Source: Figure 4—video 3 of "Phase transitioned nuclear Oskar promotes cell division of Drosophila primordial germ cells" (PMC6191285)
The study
The authors examine the physical properties and function of germ granules, membraneless protein bodies of germ cells, in Drosophila embryos and in cultured cells made to express the germ plasm protein Oskar.

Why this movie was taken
It is a FRAP (fluorescence recovery after photobleaching) recording in a live Drosophila S2R+ cell, a cultured line of somatic origin, transiently transfected with the short isoform of Oskar tagged with mCherry (Short mCherry:Osk). The grey signal is mCherry; brighter means more unbleached tagged Oskar. The round bright bodies are granules in the nucleus; no other structure is labelled. By the methods, one granule per cell is bleached with a single strong 561 nm laser pulse after five pre-bleach images, and a confocal image is taken every second at room temperature. Single panel; the printed clock runs from 0 to 59 s. No scale bar is visible in the frames supplied.

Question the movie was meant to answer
Does tagged Oskar in a granule exchange with its surroundings, and if so how much and how fast?

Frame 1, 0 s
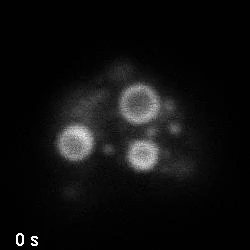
Short Oskar, the isoform that builds germ plasm at the posterior of the fly oocyte, is here condensing on its own terms in the nucleus of a somatic S2R+ cell that normally makes no germ granules. In the embryo, Oskar recruits partners such as Vasa and RNA into granules; its ability to self-associate and bind RNA probably drives assembly here too, though only mCherry:Osk is visible.

The protein has gathered into three large round granules and several small ones, leaving a much dimmer nucleoplasm. No membrane is known to enclose such granules, so their round outlines fit surface tension in a liquid-like phase, but shape alone cannot exclude a gel that set after rounding. Oskar is concentrated toward the periphery, most clearly in the largest granule, whose core is dimmer but not empty. Hollow germ granules are also known from nuclei of Drosophila primordial germ cells.

Bleaching will destroy fluorescence in one granule without removing its protein, so any return must come from unbleached Oskar moving in, from the nucleoplasm or from an unbleached part of that granule. All three large granules still carry strong signal and none shows a bleached area, so this is probably the pre-bleach state, with the others available as references.

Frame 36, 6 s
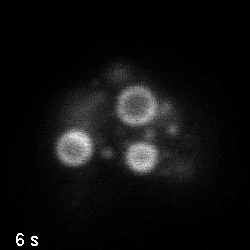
Oskar's distribution holds steady over these six seconds: the three large granules keep their size, their brightness and their Oskar-rich periphery, and none has lost signal abruptly. That supports the pre-bleach reading, although five images at one per second should have ended by about 4 s, so the pulse comes later on this clock than the methods suggest. A steady signal says nothing about exchange, because Oskar molecules could be entering and leaving at equal rates without any visible change.

The granules shift slightly, mostly together, which fits drift or rotation of the nucleus more than independent travel, and none fuses. A faint body away from the main cluster fades while the smaller hollow granule's dim core becomes clearer, both probably from a small change in focal plane rather than dissolution or remodelling. That granule's shell stays brighter on one side, perhaps because its core is off-centre, so later unevenness there should not be mistaken for recovery.

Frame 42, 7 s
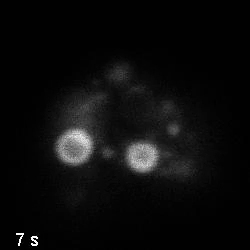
The laser pulse has now bleached mCherry across the whole of the largest hollow granule: shell and core fall together to about the level of the dim nucleoplasm within one second. The Oskar protein is almost certainly still there but dark. Dissolution would have released bright protein into the surroundings, and no such rise appears. The more distant reference granule keeps its brightness, while the nearer one dims by about 6%.

The pulse also reaches past the granule's edge. A small body beside it dims by about half, another toward the nearer reference granule nearly vanishes, and the nucleoplasm around it darkens, although part of that is simply the loss of the granule's own glow. In this plane about a quarter of all mCherry signal is gone, so even complete exchange could probably restore only about three quarters of the starting level. A faint arc persists at the far edge, perhaps incompletely bleached Oskar or out-of-focus signal.

With so little bright Oskar left inside, mixing within the granule can contribute little, so substantial recovery would need unbleached Oskar from the nucleoplasm, supplied in part by molecules leaving other granules. This frame sets the baseline and does not yet show exchange.

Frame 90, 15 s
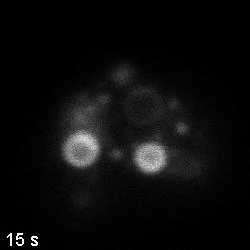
Unbleached Oskar is probably entering the bleached granule: its signal starts to climb within about two seconds of the pulse, rises by roughly 1% of the lost signal each second, and makes a faint ring clear by about 12 to 15 s. By 15 s about 8 to 9% is back. The ring has the granule's former diameter, which supports the earlier reading that the pulse darkened Oskar without dissolving the granule.

The core stays darker than the shell, yet it regains about the same fraction of what it lost, over the same seconds. That favours a shell that simply holds more Oskar over molecules binding at the surface and only later mixing inward, although light from shell above and below the focal plane could brighten the core too.

Signal rises on every side of the rim, so supply from the surrounding nucleoplasm explains this better than spread from the arc left at the far edge. The two reference granules lose at most about 2%. A focus change alone is unlikely, because the gain is steady and the reference granules do not brighten. The final extent and rate remain open.

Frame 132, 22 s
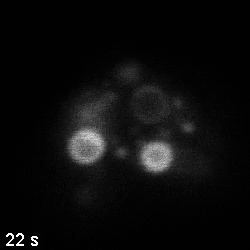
Unbleached Oskar continues to enter the bleached granule, now at about two thirds of the earlier pace: over these seven seconds it regains roughly another 5% of the lost signal, and its shell forms a nearly complete ring. About 14% has returned 15 s after the pulse, so most of the Oskar there has not been replaced. Exchange could be held back by the sparse soluble pool, by slow passage across the granule's surface, or by slow release of bound dark Oskar.

The core brightens as well, by about the same fraction as the shell. Arriving Oskar therefore seems to spread through the granule about as fast as it enters, which weakens the idea of inward mixing as the slow step, unless the core's gain is mainly blur from the shell. With the rim even and the far-edge arc no longer standing out, supply from around the granule remains the better explanation.

The reference granules dim by about 2 to 3%. Imaging, a focus change or Oskar leaving for the bleached granule would each explain so small a loss. The granules shift largely together, without fusing, as expected for nuclear drift.

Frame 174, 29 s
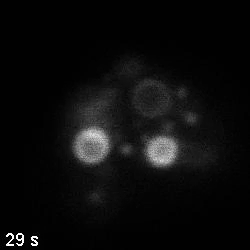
The bleached granule keeps gaining unbleached Oskar, more slowly: over these seven seconds it recovers about another 4% of the lost signal, several times the flicker from second to second, and about 17% has returned 22 s after the pulse. Its shell is a more even, complete ring but still far dimmer than the reference granules. The ring keeps its diameter, so the dark protein still holds the granule together while its molecules are gradually replaced.

The core gains in step with the shell, so the granule is refilling with its original pattern rather than from the rim inward, with the earlier caution about blur. Slow supply or slow entry across the surface fits that better than slow mixing inside.

The reference granules dim slightly, by 1 to 3%, while the bleached one brightens, so better focus on all of them does not explain the gain. Focus does shift somewhat, since hazy bodies elsewhere in the nucleus fade while a small one sharpens. The small body toward the nearer reference granule, almost lost at the pulse, is visible again and slowly gaining, perhaps by its own exchange with soluble Oskar, although the focus shift makes this less certain.

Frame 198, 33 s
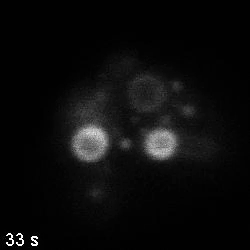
Oskar exchange in the bleached granule almost pauses over these four seconds: it gains at most about 1% of the lost signal, close to the flicker between seconds, and stands near 18% about 26 s after the pulse. The pace so far would have added about 2%, so this is a small shortfall, too short to show that the exchangeable Oskar has run out. A slight tilt of the nucleus could hide part of the gain.

The granules do turn slightly as a set: the reference granule with the less distinct core moves more than the clearly hollow one, while the bleached granule shifts in the matching sense. That strengthens the earlier reading of nuclear rotation over independent travel. The bleached granule keeps its diameter and its place among its neighbours, as expected if its dark Oskar still forms an intact body, perhaps confined by surrounding chromatin.

Changes in the faint bodies probably reflect slight tilt or focus. The clearly hollow reference granule holds steady and the other dims by about 2%.

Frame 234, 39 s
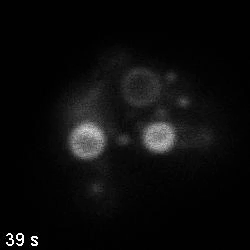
Oskar exchange is plainly under way again: over these six seconds the bleached granule regains about another 4% of the lost signal, reaching about 22% some 32 s after the pulse. Shell and core brighten together, so the granule goes on refilling with its original pattern, a brighter rim around a darker core. It is still far dimmer than the reference granules, so most of its Oskar has not yet been replaced.

The ring's diameter changes by about 1% at most, and the two reference granules dim by about 2% while the bleached one gains. A shared change of focus would not do that, although the small body between the reference granules blurs and fades, so a slight tilt may add to the gain. The opposite trends are what exchange through a common soluble pool would produce, with dark Oskar moving out and bright Oskar in, but imaging could also dim the references.

The large granules turn together by a few degrees and drift the same way, keeping nearly constant spacing. This strengthens the case for rotation of the whole nucleus, with chromatin probably holding the granules in place relative to one another, although an unlabelled nucleus cannot show that directly.

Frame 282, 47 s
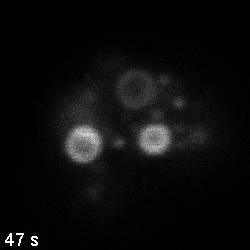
Oskar turnover in the bleached granule continues at a slow, measurable pace: over these eight seconds it regains about another 3% of the lost signal, reaching about 25% some 40 s after the pulse. Most of that gain is in the shell, while the core rises only a little. The rate has eased from about 1% per second just after the pulse to roughly 0.5%, but it has not fallen to zero, so no plateau is established.

The slower gain fits a supply that is thinning, Oskar molecules with a range of binding times, or both. It does not require an immobile pool. The clearly hollow reference granule holds steady while the other dims slightly, so the shell's gain is not a general brightening. The core's smaller rise here is within its scatter, and the smaller reference granule's more distinct core at 47 s points to a small focus change.

The granules wobble and then shift together, mostly between 45 and 47 s, keeping nearly the same spacing. This step is mainly translation, so the whole nucleus or cell probably moved, with little added rotation. The faint outlying body fades, probably by leaving focus.

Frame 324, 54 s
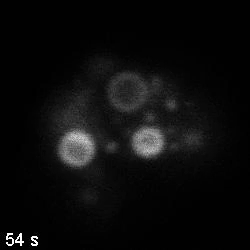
Unbleached Oskar keeps entering the bleached granule, a little faster than in the previous interval: over these seven seconds its shell regains about another 5% of the lost signal and stands near 30% about 47 s after the pulse. The shell is a crisper, even ring around a core that gains more modestly, and it is still well below the reference granules. Its diameter matches the granule's original size to within about 1%, so Oskar is being replaced inside a body that neither grows nor shrinks.

The two reference granules dim by about 3 to 4% over the same seconds. Opposite trends in neighbours of the same nucleus suggest that bright Oskar leaves them and reaches the bleached granule through the nucleoplasm, while dark Oskar moves the other way. Imaging loss in the references remains possible, and a small focus change may sharpen the ring.

The granules move one way, return, then shift together again, most clearly after 52 s. All three travel about the same distance and keep their spacing, as expected if the whole nucleus or cell moves.

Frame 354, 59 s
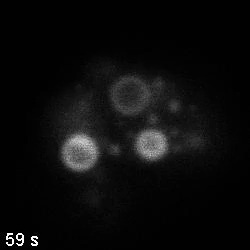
Oskar in the bleached granule ends the recording about one third replaced: its shell gains another 1 to 2% over the last five seconds and stands near 32% of the lost signal about 52 s after the pulse, with the core close behind. Recovery has been slow and almost continuous, with no plateau reached, so the movie shows exchange with the surroundings but not its final extent.

The reference granules are now about 13 to 15% dimmer than just after the pulse, although they held steady before it. Together they have lost about as much signal as the bleached granule gained, while the total in this plane has changed by only about 2%. Oskar passing between granules through the nucleoplasm probably explains much of this, although imaging loss offset by Oskar arriving from outside the plane could look similar.

Shell and core refilled nearly in proportion, so slow mixing inside is a less likely brake than scarce soluble Oskar or slow passage across the surface. Blur between shell and core limits that reading, and a bleach of only part of the granule would test it.

The granules keep moving the same way until about 56 s, then shift back together. None fuses or changes size, so they remain intact while their Oskar turns over.

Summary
Short Oskar, expressed in a somatic S2R+ cell, condenses into stable round nuclear granules, probably through self-association and binding to RNA or other partners that are not visible here; these cells do not make Oskar or Vasa of their own [PMC5458760]. The three large granules hold far more Oskar than the nucleoplasm, and it is concentrated toward their periphery (0 to 6 s). At 7 s the pulse darkens the largest granule, shell and core together, probably destroying fluorescence while leaving the protein in place. It also dims nearby small bodies, removing about a quarter of the signal in this plane.

Unbleached Oskar then enters slowly and almost continuously. Of the signal lost, about 8% is back at 15 s, 17% at 29 s, 25% at 47 s and 32% at 59 s, with one brief slow stretch near 29 to 33 s. Shell and core refill nearly in proportion, restoring the original pattern. Meanwhile the two reference granules dim by about 13 to 15%. The granules turn together by roughly 15 to 18 degrees, none fuses, and none clearly changes size, as expected for stable bodies carried by a moving nucleus.

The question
Yes, tagged Oskar exchanges with its surroundings: the bleached granule brightens steadily while its neighbours do not. It recovers about one third of the lost signal in 52 s, starting near 1% per second and slowing to roughly 0.5%. Because the pulse itself destroyed about a quarter of the bright Oskar in view, this is probably over 40% of what complete exchange could restore. No plateau is reached, so a half-time and an immobile fraction cannot be given; fitted plateaus range from about 40 to 70% depending on how the references' dimming is treated. Bleaching the whole granule does not separate scarce soluble Oskar from slow passage across the surface. Theory and simulation show that even, whole-body recovery is expected when exchange is slower than internal mixing [PMC11424094], and the parallel return of shell and core leans that way, limited by optical blur.

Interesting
1. Oskar returns to shell and core at nearly the same fractional rate, so the hollow pattern is rebuilt as it was. The core probably excludes Oskar or holds another component, rather than merely filling late. The pattern is clear, its cause uncertain. Staining for RNA or chromatin, and half-granule bleaching with z-stacks, would test this.

2. The reference granules dim as the bleached one brightens, and the two changes are about equal. Oskar may circulate among granules through the nucleoplasm. I am moderately confident, because the references held steady before the pulse and the total in the plane barely falls, but imaging loss with supply from other planes could mimic it. An unbleached control cell imaged the same way would test it. The small body toward the nearer reference granule regains roughly half or more of its lost contrast by the end, against a third for the large granule. Smaller granules may exchange faster, although focus makes this uncertain and the body on the other side shows no such clear return.

3. Neighbouring granules turn as a set and keep nearly the same spacing without fusing. In another movie of this study, touching granules of the same tagged protein appear to merge within minutes, so lack of fusion here may only mean that the large granules do not touch. Chromatin may also hold them apart. I am fairly sure of the shared motion, but not of tethering. Tracking them with labelled chromatin and a nuclear envelope marker, then loosening chromatin or pushing granules together, would test it.

